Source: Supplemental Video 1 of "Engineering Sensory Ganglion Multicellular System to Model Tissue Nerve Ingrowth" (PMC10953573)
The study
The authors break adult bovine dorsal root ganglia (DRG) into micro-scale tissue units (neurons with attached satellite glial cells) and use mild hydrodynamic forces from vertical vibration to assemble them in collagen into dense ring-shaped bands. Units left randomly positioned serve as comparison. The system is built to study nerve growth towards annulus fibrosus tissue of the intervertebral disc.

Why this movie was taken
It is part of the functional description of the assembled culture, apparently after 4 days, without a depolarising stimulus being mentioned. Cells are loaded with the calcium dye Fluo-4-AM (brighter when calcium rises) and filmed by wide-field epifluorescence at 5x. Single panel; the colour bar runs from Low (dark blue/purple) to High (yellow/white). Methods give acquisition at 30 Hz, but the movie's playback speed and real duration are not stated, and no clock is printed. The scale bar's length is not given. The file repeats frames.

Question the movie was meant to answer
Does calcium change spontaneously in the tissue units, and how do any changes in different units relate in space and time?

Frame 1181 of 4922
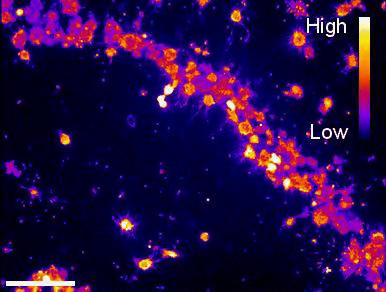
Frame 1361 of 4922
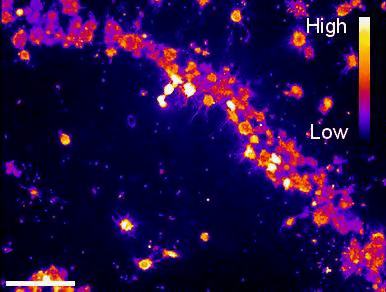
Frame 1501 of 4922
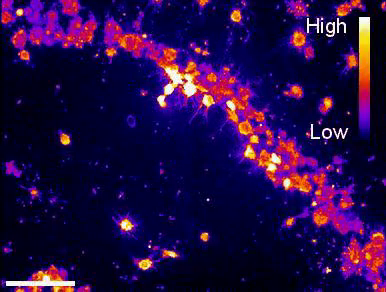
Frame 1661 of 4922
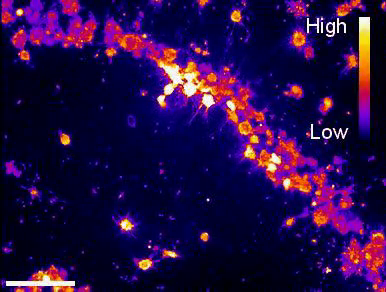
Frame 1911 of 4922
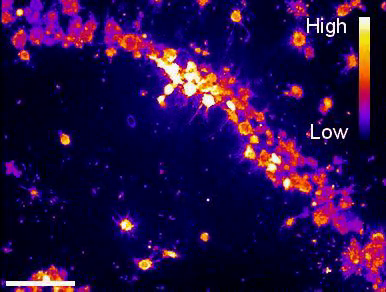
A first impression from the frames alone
The calcium wave slows with distance roughly as a diffusing signal would, and the late outlier may lie on the same curve. Seen: straight-line distance from the chain's outer end and approximate arrival frame suggest a decelerating, roughly radial front. The first large soma responds by about 1266-1361, the second by about 1501, the inner-edge tissue by about 2109-2250, the ring-like cell by about 2671-2891, and the small cell behind it only after about 3450. By eye on the contact sheets, distance squared divided by time since the chain fired stays within about a factor of two for these cells, for the opposite direction and for the detached bodies. My earlier notes gave a single mean speed, which hides this. Established: a regenerative relay tends toward constant speed, whereas a mediator diffusing from a limited source arrives with roughly square-root-of-time spacing and then fails at a finite radius. Inference: one release near the chain, with little regeneration, could explain the slowing, the limited radius and the late last arrival. A weakening relay could look similar.

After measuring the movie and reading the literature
Slowing, circular calcium wave from one fading cell
In one movie of a lab-built band of cow sensory-ganglion cells, a calcium signal spreads in circles from a single small unit that later stays dimmer, and it slows and weakens with distance, as either a diffusing chemical or a fading cell-to-cell relay would.

Nothing in these files can test the cause of this wave: there are no blockers, no flow, no membrane-integrity dye and no second assembled culture. What can be tested is its shape.

A calcium rise begins at one small unit at the tip of a chain on the band's inner edge and spreads outward. Strong responses appear in 39 of 40 units within 80 px, 8 of 17 at 80-105 px and 0 of 35 beyond. The first reader judged that it slows and that distance squared over time stays roughly constant. Over the 47 responders this holds: the ratio stays between about 3.4 and 4.35 px2/frame by bin, and slowing fits clearly better than constant speed for half-rise times. A test immune to display clipping agrees.

There are limits. Using only the 26 distant units that never clip, slowing and constant speed cannot be separated, and with higher thresholds most slowing lies in the first 40 px. For 20% rise times the bootstrap interval just includes no difference. A fast near zone followed by slower spread is therefore possible.

Arrival follows straight-line distance somewhat better than tissue path, and responses grow weaker and more sluggish with distance. This suits a signal outside cells, but does not single out diffusion: a relay that weakens with distance fits as well (AICc 113.8 against 113.3). The late small cell fits both at half-rise, though its early rise is 14-18 s late; detached bodies lag 4-6 s; two weak far units arrive 13-16 s too early for both models.

The first unit to rise is the only one of 160 to end clearly dim, at 57% of its start; the next lowest ends at 94%. I infer, without proof, that it leaked dye and messenger. It drops below its starting level only late (frame 2035), so recovery from high starting calcium remains open.

In the random culture 1 of 94 units flashed and nothing followed. The paper reports cell-to-cell transmission and zero-lag synchrony in Fig. 3, without speed, distance law, mediator or source fate; Figs 2, 4 and 9 and the supplement add nothing on the wave. Slowing, diffusion-like waves are known in astrocytes and injured endothelium. This is a new case of that kind: one wave, in one movie. Its main use is a caution that 'synchrony' here could be one cell's leak.

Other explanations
1. Relay that weakens with distance, about 40% (including a two-zone form: fast boosted zone near the source, slower spread beyond). For: ties with diffusion (AICc 113.8 vs 113.3), is best in the clip-independent test (rms 2.4 vs 3.4 s for the square law; threshold diffusion was not refitted there), and extrapolates slightly better. Against: straight-line ordering and longer rise times require the relay signal to be largely extracellular.

2. Constant speed or spread only through touching cells, about 4%. For: it cannot be excluded in the 26 unclipped distant units, it predicts one of three weak units (15) best at half-rise, and detached bodies lag 4-6 s. Against: fits over all 47 units and the clip-independent test.

3. Simultaneous synaptic or spike-driven synchrony, under 2%. Against: delays of seconds and a smooth front.

4. Glare, scaling or drift, under 2% for the wave itself. Glare does add slow early feet to weak distant traces, which is why 20% rise is less reliable than half-rise there.

5. Flow or uneven sensitivity: the fitted origin lies about 70-95 um from the chain tip on the cell-free side, and left-arm units run up to 14-18 s early. Not excluded.

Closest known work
Nearest opened: PMC5640625 (passages), mechanically stimulated astrocytes. Same: faster near zone (22.6 um/s), then slower zone (about 9 um/s) attributed to passive ATP diffusion without regeneration. Differs: astrocytes, imposed stimulus, pharmacology done.

PMC13738708 (preprint, abstract-length record opened), laser-injured endothelium. Same: front slows, stops at about 197 um, kinematics consistent with ATP diffusion. Differs: tissue, imposed injury, pharmacology.

Search openings only, not opened: PMC2857883 and PMC11023258 (injury-induced epithelial waves); PMC7148261 and PMC5696352 (ganglion neuron-glia signalling reviews). A wound release-and-diffusion model that I recalled was searched for and not returned.

Left as new: one unstimulated slowing wave measured in adult sensory-ganglion tissue units, with its origin at a unit that ends dimmer. The searches returned no such measurement, but covered only openly licensed titles and abstracts.

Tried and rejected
Constant speed and in-tissue path (several gap costs) fitted worse over all units, but dropping every clipped unit removed the discrimination because only 51-99 px remained. Absolute-threshold crossing on unclipped pixels was added to answer this. The free-origin fit did not improve sector cross-validation over the fixed origin. D could not be read off: 150-1500 um2/s fit similarly depending on source type. The weak held-out units went against diffusion and the decaying relay: units 34 and 56 arrived 13-16 s earlier than both predicted at half-rise, nearer the square law (3-4 s early), and 8-13 s later than constant speed predicted; unit 15 was best predicted by constant speed. The cell-free halo was not used as a dye plume, since glare explains it too. Timing could not be read from a file header.

